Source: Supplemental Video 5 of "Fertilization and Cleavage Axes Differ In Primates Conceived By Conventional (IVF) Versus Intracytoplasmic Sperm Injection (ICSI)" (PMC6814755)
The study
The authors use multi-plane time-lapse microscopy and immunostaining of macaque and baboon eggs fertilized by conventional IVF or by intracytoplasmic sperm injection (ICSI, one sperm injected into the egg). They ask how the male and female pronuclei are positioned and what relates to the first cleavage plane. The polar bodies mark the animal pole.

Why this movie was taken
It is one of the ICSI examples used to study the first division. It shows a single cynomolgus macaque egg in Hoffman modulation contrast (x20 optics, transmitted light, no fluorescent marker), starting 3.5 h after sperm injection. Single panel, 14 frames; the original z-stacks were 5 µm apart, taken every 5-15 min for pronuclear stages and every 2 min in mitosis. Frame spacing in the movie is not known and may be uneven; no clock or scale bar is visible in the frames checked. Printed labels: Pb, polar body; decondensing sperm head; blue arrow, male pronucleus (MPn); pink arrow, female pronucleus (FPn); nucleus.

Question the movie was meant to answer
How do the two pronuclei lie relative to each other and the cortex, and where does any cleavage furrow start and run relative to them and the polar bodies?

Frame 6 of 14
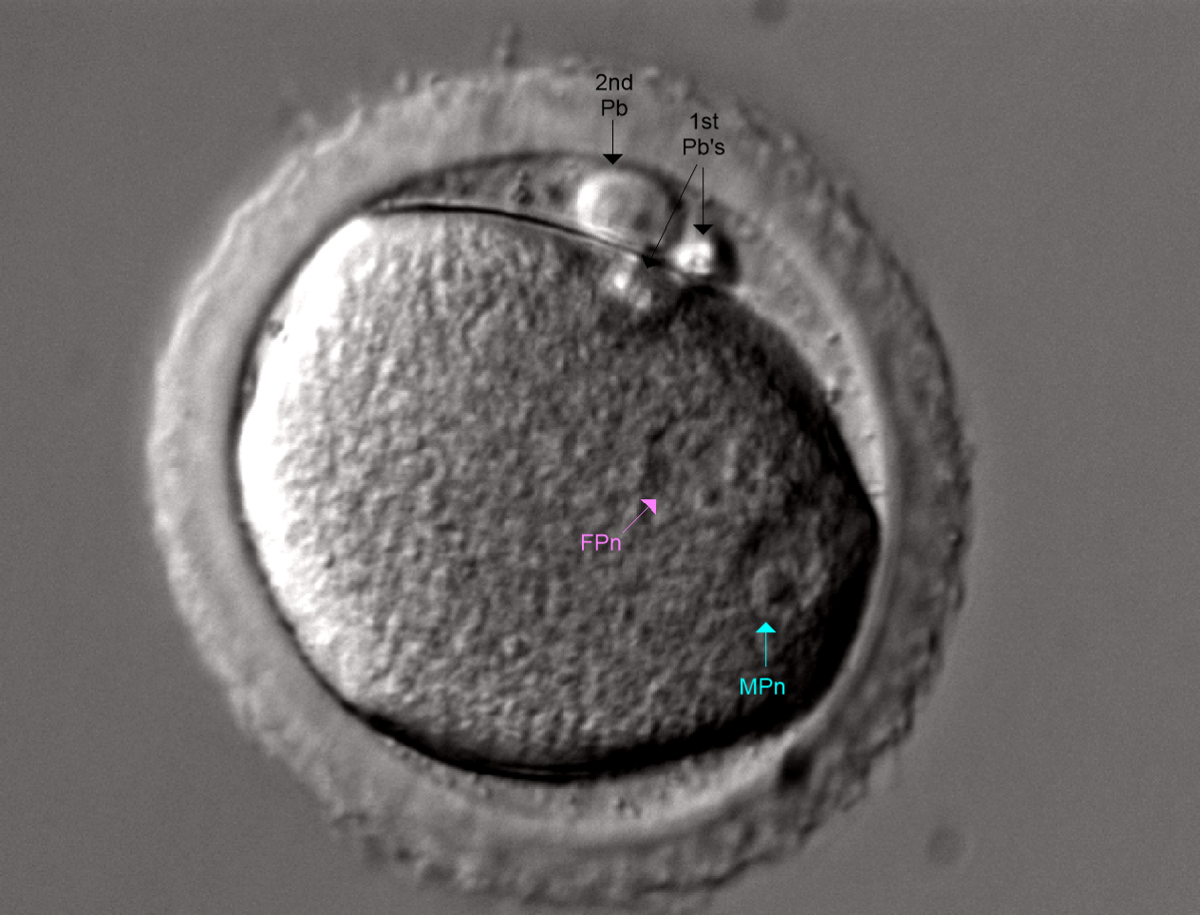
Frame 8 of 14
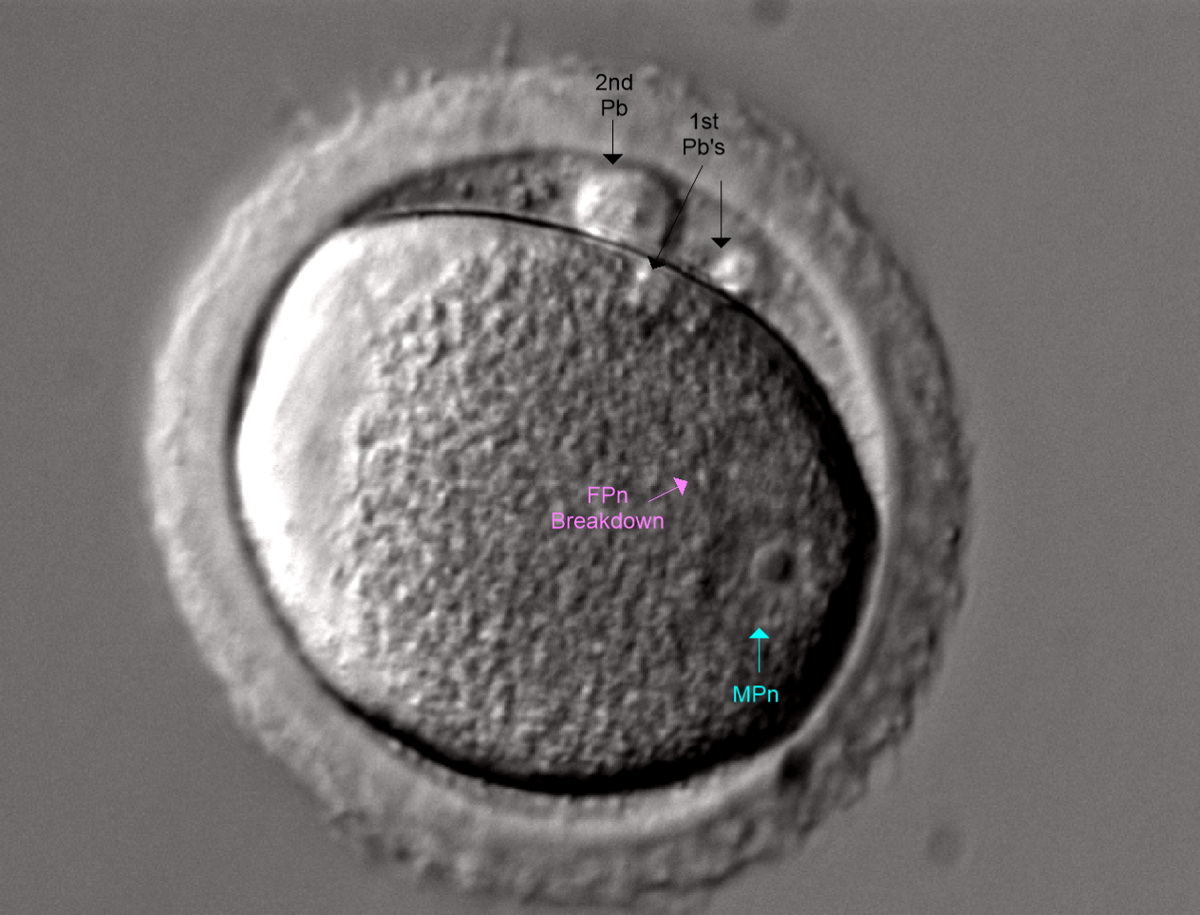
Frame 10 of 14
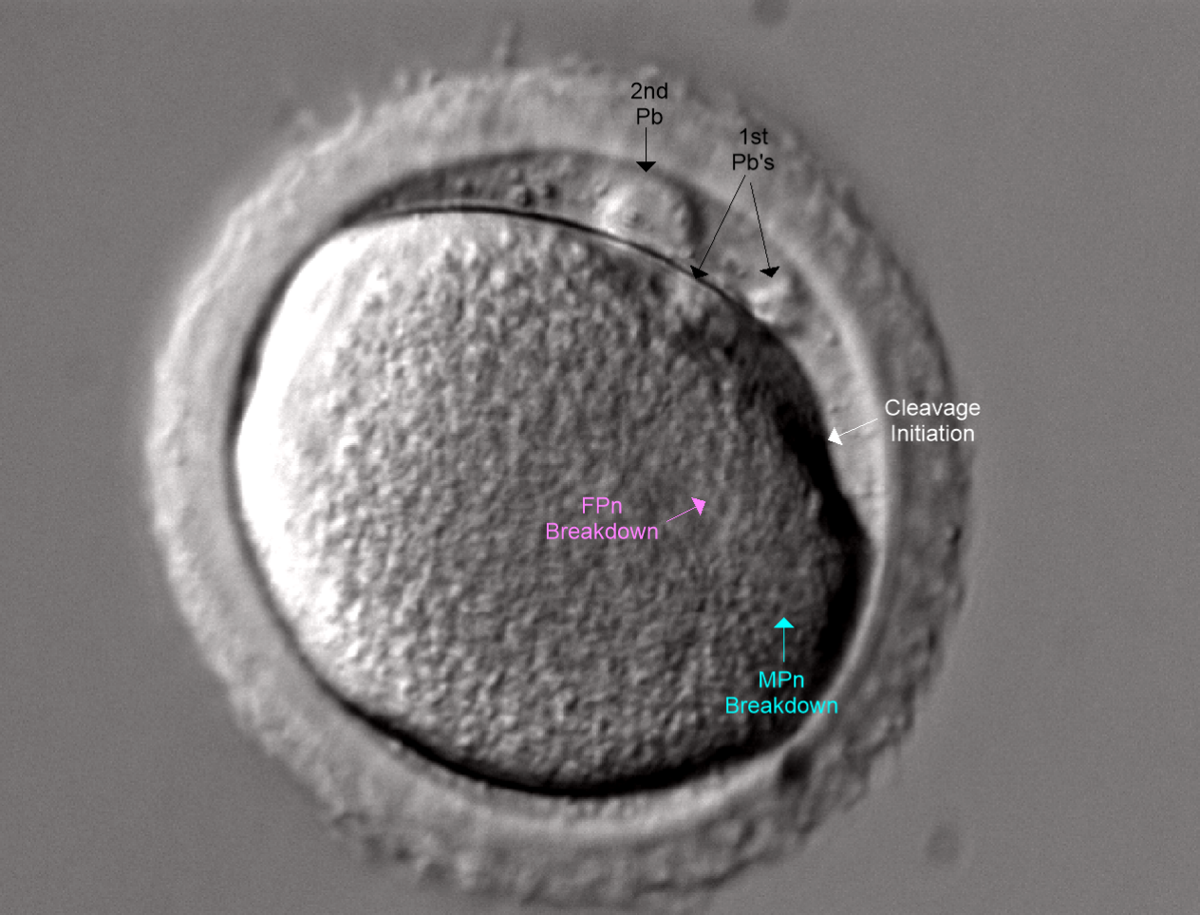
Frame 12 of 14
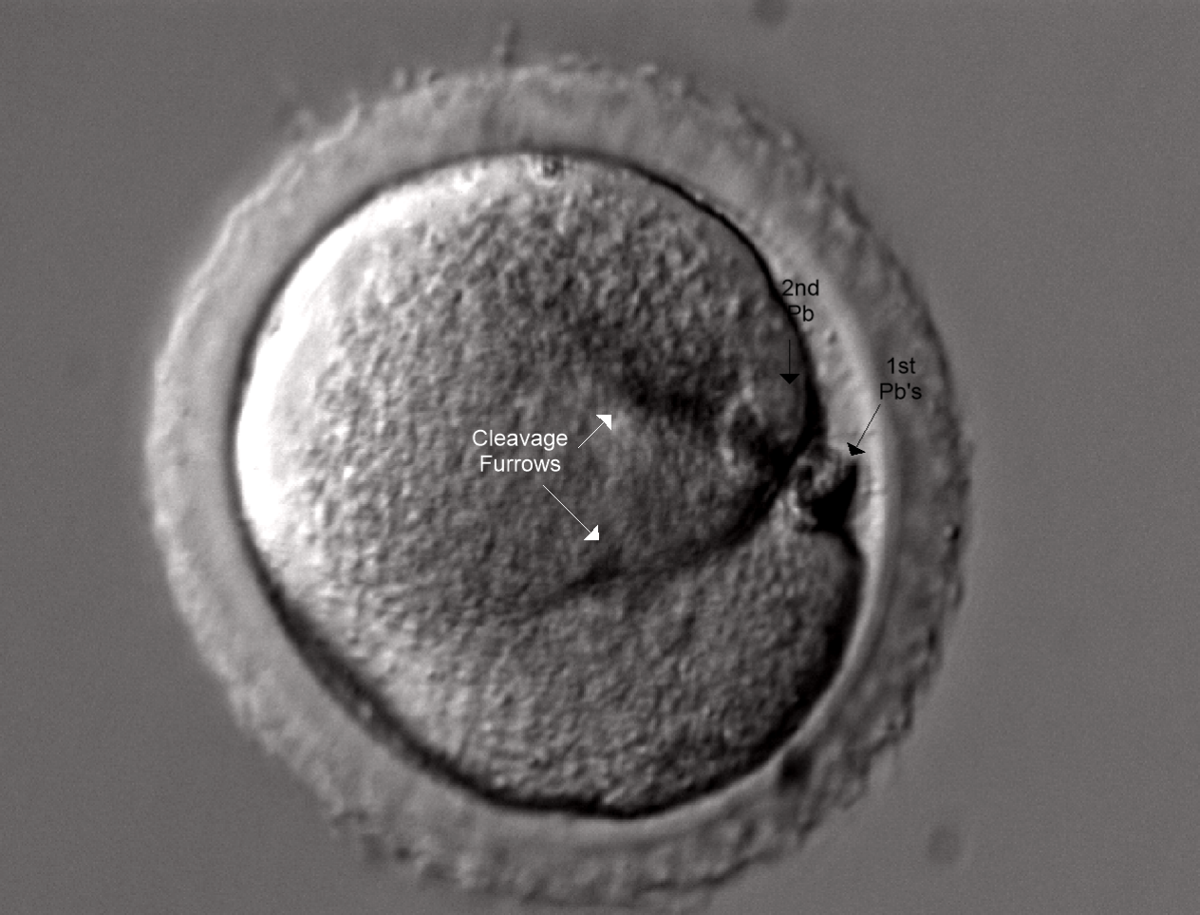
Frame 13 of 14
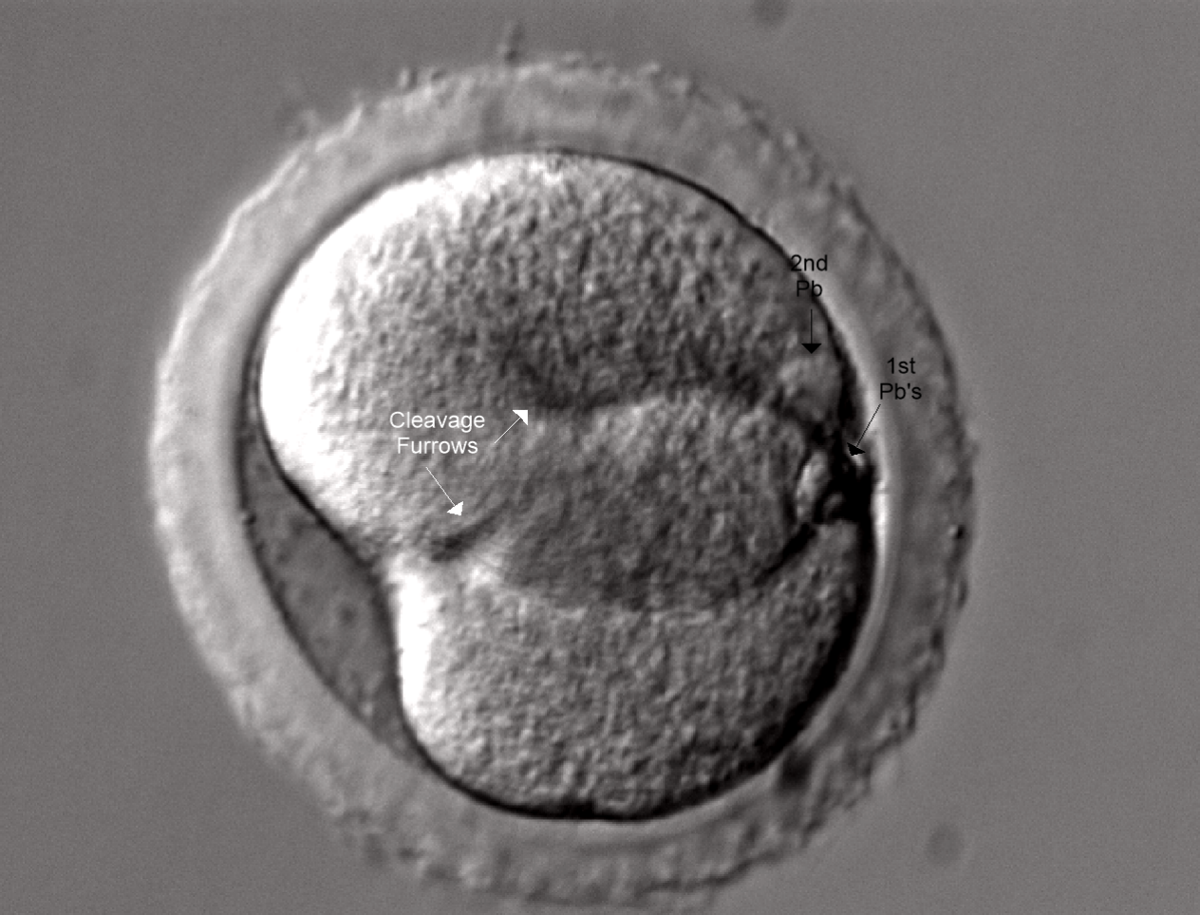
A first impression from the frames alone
Pronuclei pair off-centre and parallel to the cortex, and a one-sided furrow opens in the cortex above them. Seen: the pronuclei never reach the egg centre. In frame 7 they lie side by side along the side cortex, and both break down there. The first dip (frame 10) and deep notch (frame 11) form in the overlying cortex, 60-70° from the polar bodies, while the opposite cortex stays smooth. Known: many mammalian zygotes bring their pronuclei toward the centre before mitosis. Inference: an eccentric spindle could signal the near cortex first, so the place of pronuclear meeting, rather than the polar body, would set where cleavage starts. The eccentricity could itself follow from where ICSI deposited the sperm.

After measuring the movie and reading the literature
Off-centre nuclei and a one-sided first cleavage
In this monkey egg the two parental nuclei stay near one side and the first division cut opens on that same side, which the source paper already describes, although in this view it opens closer to the egg-derived nucleus than to the sperm-derived one named in the caption.

First the limits. The tests that would show cause (spindle and chromatin markers, RhoA, 3D position, displacement of the pronuclei) cannot be run on this transmitted-light movie. Mechanism is inferred throughout.

The observation holds in this one egg. In frame 7 both pronuclei lie on one side, the male at 0.87 and the female at 0.63 of the egg radius. Their axis parallels the flattened side cortex within a degree, but makes 54 degrees with the radius there, so 'parallel' is true of that stretch only. Between frames 9 and 10 the zona is still, the cortex on that side sinks by up to 27 px, 9% of the radius, and the opposite cortex moves 1 px or less; the interval before shows no dip. The second polar body is about 63 degrees away, a first polar body fragment only about 36. The polar bodies then slide toward the furrow.

The dip is centred near 8 degrees, close to the female pronucleus (+4) and 28-31 degrees from the male, over which the cortex hardly moves. The caption says 'near the formerly intact male pronucleus'. About two hours pass between breakdown and furrow and depth is unknown, so this is a caution, not a refutation. Across four ICSI movies the start is nearer the female pronucleus in two and nearer the male in two; the pair midpoint is nearer than the male in four of four, by margins within placement error.

Three of three other ICSI movies reaching cleavage start a furrow on the pronuclear side, but only Video 4 looks one-sided; Videos 6 and 7 also move elsewhere. The androgenote furrows beside its cortical male pronucleus; the parthenogenote is also one-sided. The paper reports asymmetric furrows in parthenogenotes with central spindles, and few cortical contacts in ICSI spindles. Eccentricity may bias the side; it is not required for one-sidedness.

The source paper already reports this: the egg is Fig. 3C, with eccentric para-tangential pairing and asymmetric furrows tabulated. The idea that injection site causes eccentricity fits poorly: IVF zygotes are eccentric too and pairs formed after central injection move to the cortex. Two of 14 furrows did start at and run through the marked injection point. Egg shape remains an open rival here; a mouse study favours the short diameter. One human spindle paper could not be opened. What is left is a small offset from the male pronucleus, checkable in the authors' own z-stacks.

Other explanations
(1) Polar body/animal pole sets the start: about 5%. Against: 2nd polar body about 63 deg away at onset, and polar bodies move into the furrow afterwards. For: a 1st polar body fragment is only about 36 deg away. Untested causally.
(2) Egg shape or the perivitelline gap sets the start: about 12%. For: the dip lies between the flattened side and the angular corner, over a gap; a mouse study finds cleavage along the short diameter. Against: another gap at upper left does not dip; Video 4 starts from a nearly round egg. Not excluded.
(3) Intrinsic one-sided furrowing unrelated to spindle eccentricity: about 13%. For: parthenogenotes with central spindles do it. Against: the furrow has a start on the pronuclear side in 4 of 4 ICSI movies, counting this one.
(4) Projection or focus makes the apparent side misleading: about 5%. The zona is still and the opposite cortex moves 1 px or less at onset, so the dip is real; the exact MPn/FPn offset may still be projection.

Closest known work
Nearest: PMC6814755 (source, opened): same egg and same claim, with population tables. Left as new: only the projected offset of this start from the MPn, unconfirmed in 3D.
PMC11741683 (opened): mouse ICSI at chosen sites; cleavage prefers the short diameter; side of furrow start not seen in passages read.
PMC13221487 (opened): human zygotes, alignment of cleavage plane with pronuclear and polar axes versus live birth; side of furrow start not seen in passages read.
PMC9016623 (opened): unilateral furrows in multinucleate Dictyostelium placed by asters; different system.
PMC12013513 (abstract only): anillin and unilateral furrowing in the C. elegans zygote.
PMC11286845 (human zygotic spindle orientation) could not be opened. Rappaport 1961 seen only as a citation.

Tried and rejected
Dark-threshold edge detection was contaminated by labels and zona; replaced by radial-profile registration, which reads 1 px or less on still cortex and finds the visible dip. Values at low correlation or crossed by labels or polar bodies (56-68 deg at 9-10; 16-28 deg at 10-11) were not used. In Videos 4, 6, 7 the method ran on unregistered frames: Video 4 shows large inward and outward shifts on many sides, Video 6 has many low correlations and inward motion near 170-200 deg, and Video 7's lower dip was not resolved at frame 4 (correlation 0.31). For those, furrow sites were placed by eye with the printed labels. Correction to my first report: injection-point starts are 2/14, not 0/14. Polar body as start site rejected for this egg only. No rates, because frame spacing is uneven.

